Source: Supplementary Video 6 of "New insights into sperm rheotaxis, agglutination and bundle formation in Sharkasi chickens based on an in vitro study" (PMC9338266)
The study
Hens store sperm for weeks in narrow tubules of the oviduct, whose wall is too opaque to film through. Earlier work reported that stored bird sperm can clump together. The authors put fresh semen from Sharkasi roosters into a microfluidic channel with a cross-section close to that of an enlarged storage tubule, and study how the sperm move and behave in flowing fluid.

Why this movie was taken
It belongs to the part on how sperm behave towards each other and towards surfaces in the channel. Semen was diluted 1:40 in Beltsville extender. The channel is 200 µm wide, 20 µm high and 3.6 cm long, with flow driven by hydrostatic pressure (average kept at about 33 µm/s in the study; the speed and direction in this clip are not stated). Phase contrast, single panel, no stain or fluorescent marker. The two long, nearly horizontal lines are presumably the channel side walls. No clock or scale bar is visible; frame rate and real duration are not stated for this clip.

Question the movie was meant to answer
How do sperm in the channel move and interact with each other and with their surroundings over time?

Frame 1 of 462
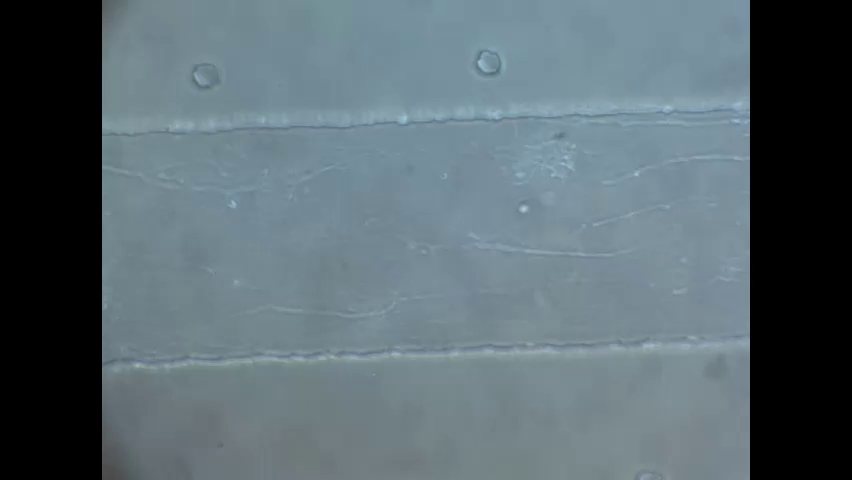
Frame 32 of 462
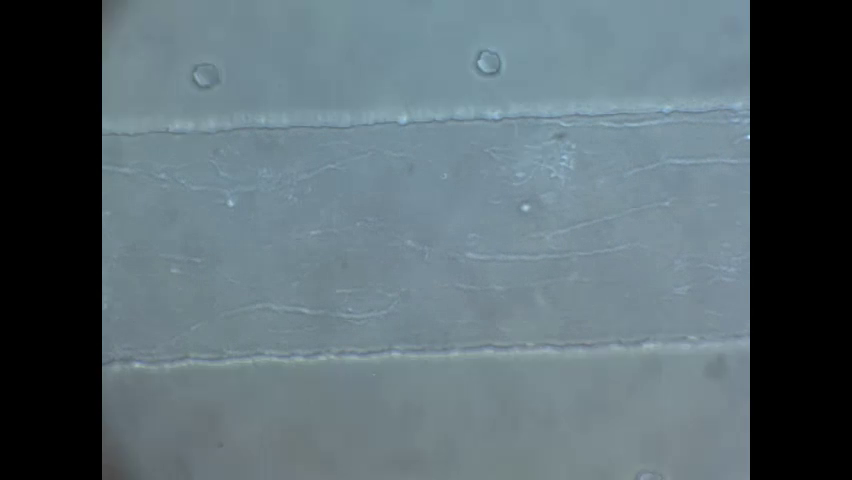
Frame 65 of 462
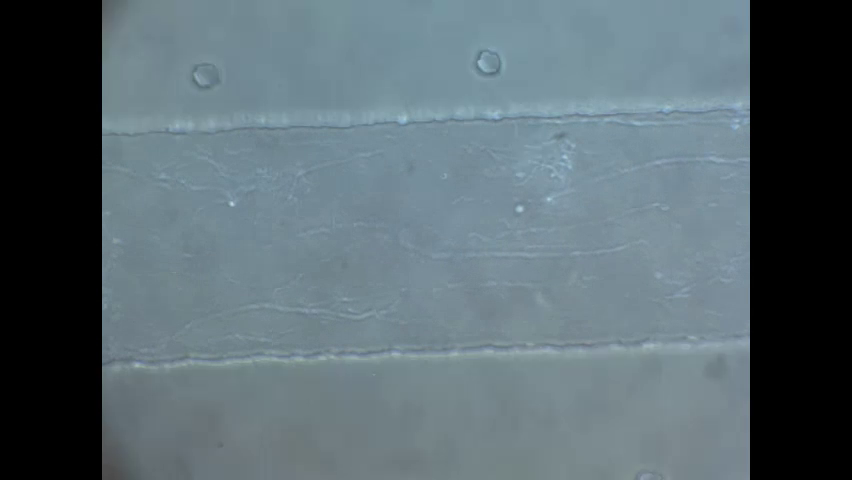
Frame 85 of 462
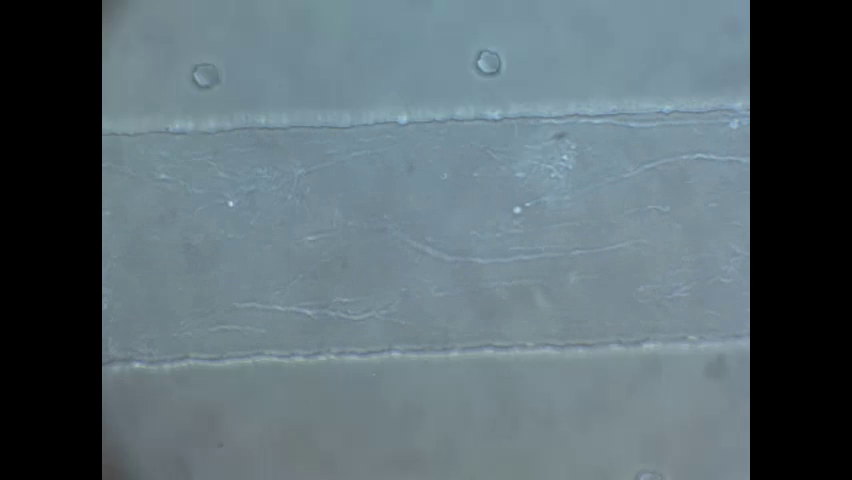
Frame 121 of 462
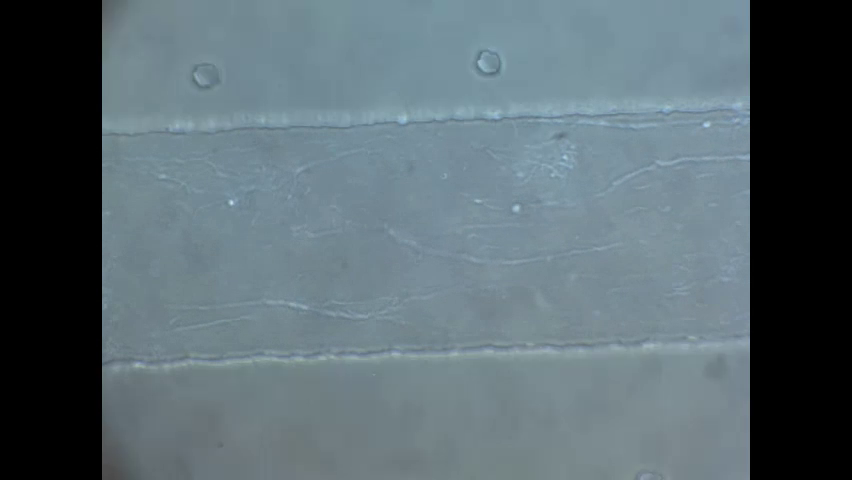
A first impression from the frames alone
Sperm assemble into thread-like lanes several cell lengths long that lengthen, fray, break and rejoin. Seen: threads reach roughly 300 µm (trail, about frame 150) and 365 µm (opposite-wall lane, about 326), split into parallel strands and forks (65, 235, 273), and regain contact (203, 326, 397). Known: a fowl sperm is about 90-100 µm long, so these must be several cells unless they are not sperm. Inference: this is not the compact clumping reported for stored bird sperm. It is a linear, staggered, reversible association in which cells slide past one another, which could let a group fill a narrow tubule without jamming.

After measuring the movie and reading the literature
Rooster sperm form long sticky threads in flow
Rooster sperm in a narrow flow channel join into threads up to a few cell lengths long, and one of two measured threads about doubled in length, which the source paper already describes; whether threads truly break and rejoin, or cells slide inside them, is not established by this film.

The weakest parts come first. Breaking and rejoining was counted on three links at four detection thresholds. In two of three the events vanish as the threshold rises, and some fall on codec refreshes; in the third they persist, but close-ups show a faint, forked free end moving and fading instead of a thread parting and healing. So 0 of 3 links are secure, although by eye the trail does seem to part and regain continuity. Sliding of cells cannot be tested here because heads are not resolved. In one high-speed bundle (Video 4) most streaks run roughly parallel; a crude edge measure gave unequal shifts, so slip is neither shown nor excluded. Nothing tests whether such threads could fill a storage tubule without jamming.

What is there: two long threads were measured, and one of the two, the lane by the lower wall, about doubled. Its typical length rose from about 167 to 322 µm, with a ratio of 1.8-2.0 at all four thresholds; the upper trail rose and then fell, with no secure net growth. A blank strip gave at most 8.5 µm. Sperm of this breed are about 100 µm long, so the threads span roughly 1.5-4 cell lengths. Forks and parallel strands are visible in both. Only 162 of 462 frames are distinct, which limits anything said about faint links.

The lower lane has a knot that hardly moves while its left end extends in the direction particles drift. This fits a sticky thread caught at one point. Whether it grew by recruiting sperm or was paid out and stretched was not separated.

Threads or bundles appear by eye in five of five other movies opened, though growth was not measured there. Two of two higher-magnification movies show bundles made of individual sperm, and micrographs show adhering tails and a coat. That argues against plain mucus, but this clip's threads were not themselves stained or enlarged.

The secure part is the source paper's own result. Its abstract reports thread-like bundles that grow by recruitment, its Results cite this very movie for long threads that catch single sperm and shorter bundles, and Figure 2 draws them joining and forming a net. All seven figures were viewed. A companion paper reports the same in two breeds. Bull sperm clusters that cells freely leave and join are a reversible relative, without attachment. Left as new are only length numbers for two threads and an unproven hint of brief breaks, so the interest is low.

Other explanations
1. Mucus, DNA or debris strands carrying sperm. For: a coat exists in micrographs, and no enzyme test was done. Against: bundles in Videos 4 and 5 are made of sperm bodies. As sole content about 4%.
2. Loose lanes of unattached sperm that slide freely, like bull dynamic clusters. For: forks, free ends coming together, unequal edge shifts in Video 4. Against: a knot held in flow, wrapped tails and coat. About 6% as main mechanism.
3. Apparent break and rejoin from focus, compression or faintness. For: event counts fall to zero at higher thresholds in 2 of 3 links, repeated frames, some events at refreshes; in the third link a moving free end. Against: gaps at 224-251 and continuity at 362-397 look real by eye. About 50% for any single gap; it does not explain the threads or the lower lane's growth.
4. Paying-out or stretching of a fixed set of cells instead of recruitment: not excluded for the lower lane.

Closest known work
Nearest: PMC9338266 (source, opened). Same threads, growth, joining and net, citing this movie. Left over: length numbers for two threads in one clip, and an unproven suggestion of brief breaks.
PMC9640612 (same group, opened): thread-like bundles in Sharkasi, fewer and shorter in Dandarawi, growing and branching into nets in a static medium; sperm length 99.9 µm. Differs in being linked to fertility.
PMC9535079 (opened at passages): bull sperm in unattached clusters that cells join and leave; same reversibility, different species, fluid and mechanism.
PMC5466690 and PMC9591104 (abstracts in search only): bull sperm clusters and bundles.
Van Krey et al., as cited by the source (not opened): thread-like aggregates on diluting fowl semen, random dissociation.

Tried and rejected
A tracer without wall masking gave false paths along the wall; replaced by a masked one with a blank control. Single-frame lengths jump when faint links cross the threshold, so block medians at four thresholds replace them as the main evidence. A brightest-spot search gave no particle speed, so none is quoted. The break-and-rejoin count came out threshold-dependent in 2 of 3 links, and the third was a moving free end, so the claim in my first version that continuity was lost and regained is withdrawn as a measured result. Video 4 edge shifts were unequal but threshold-dependent. A search for many-cell sperm trains found nothing closer.

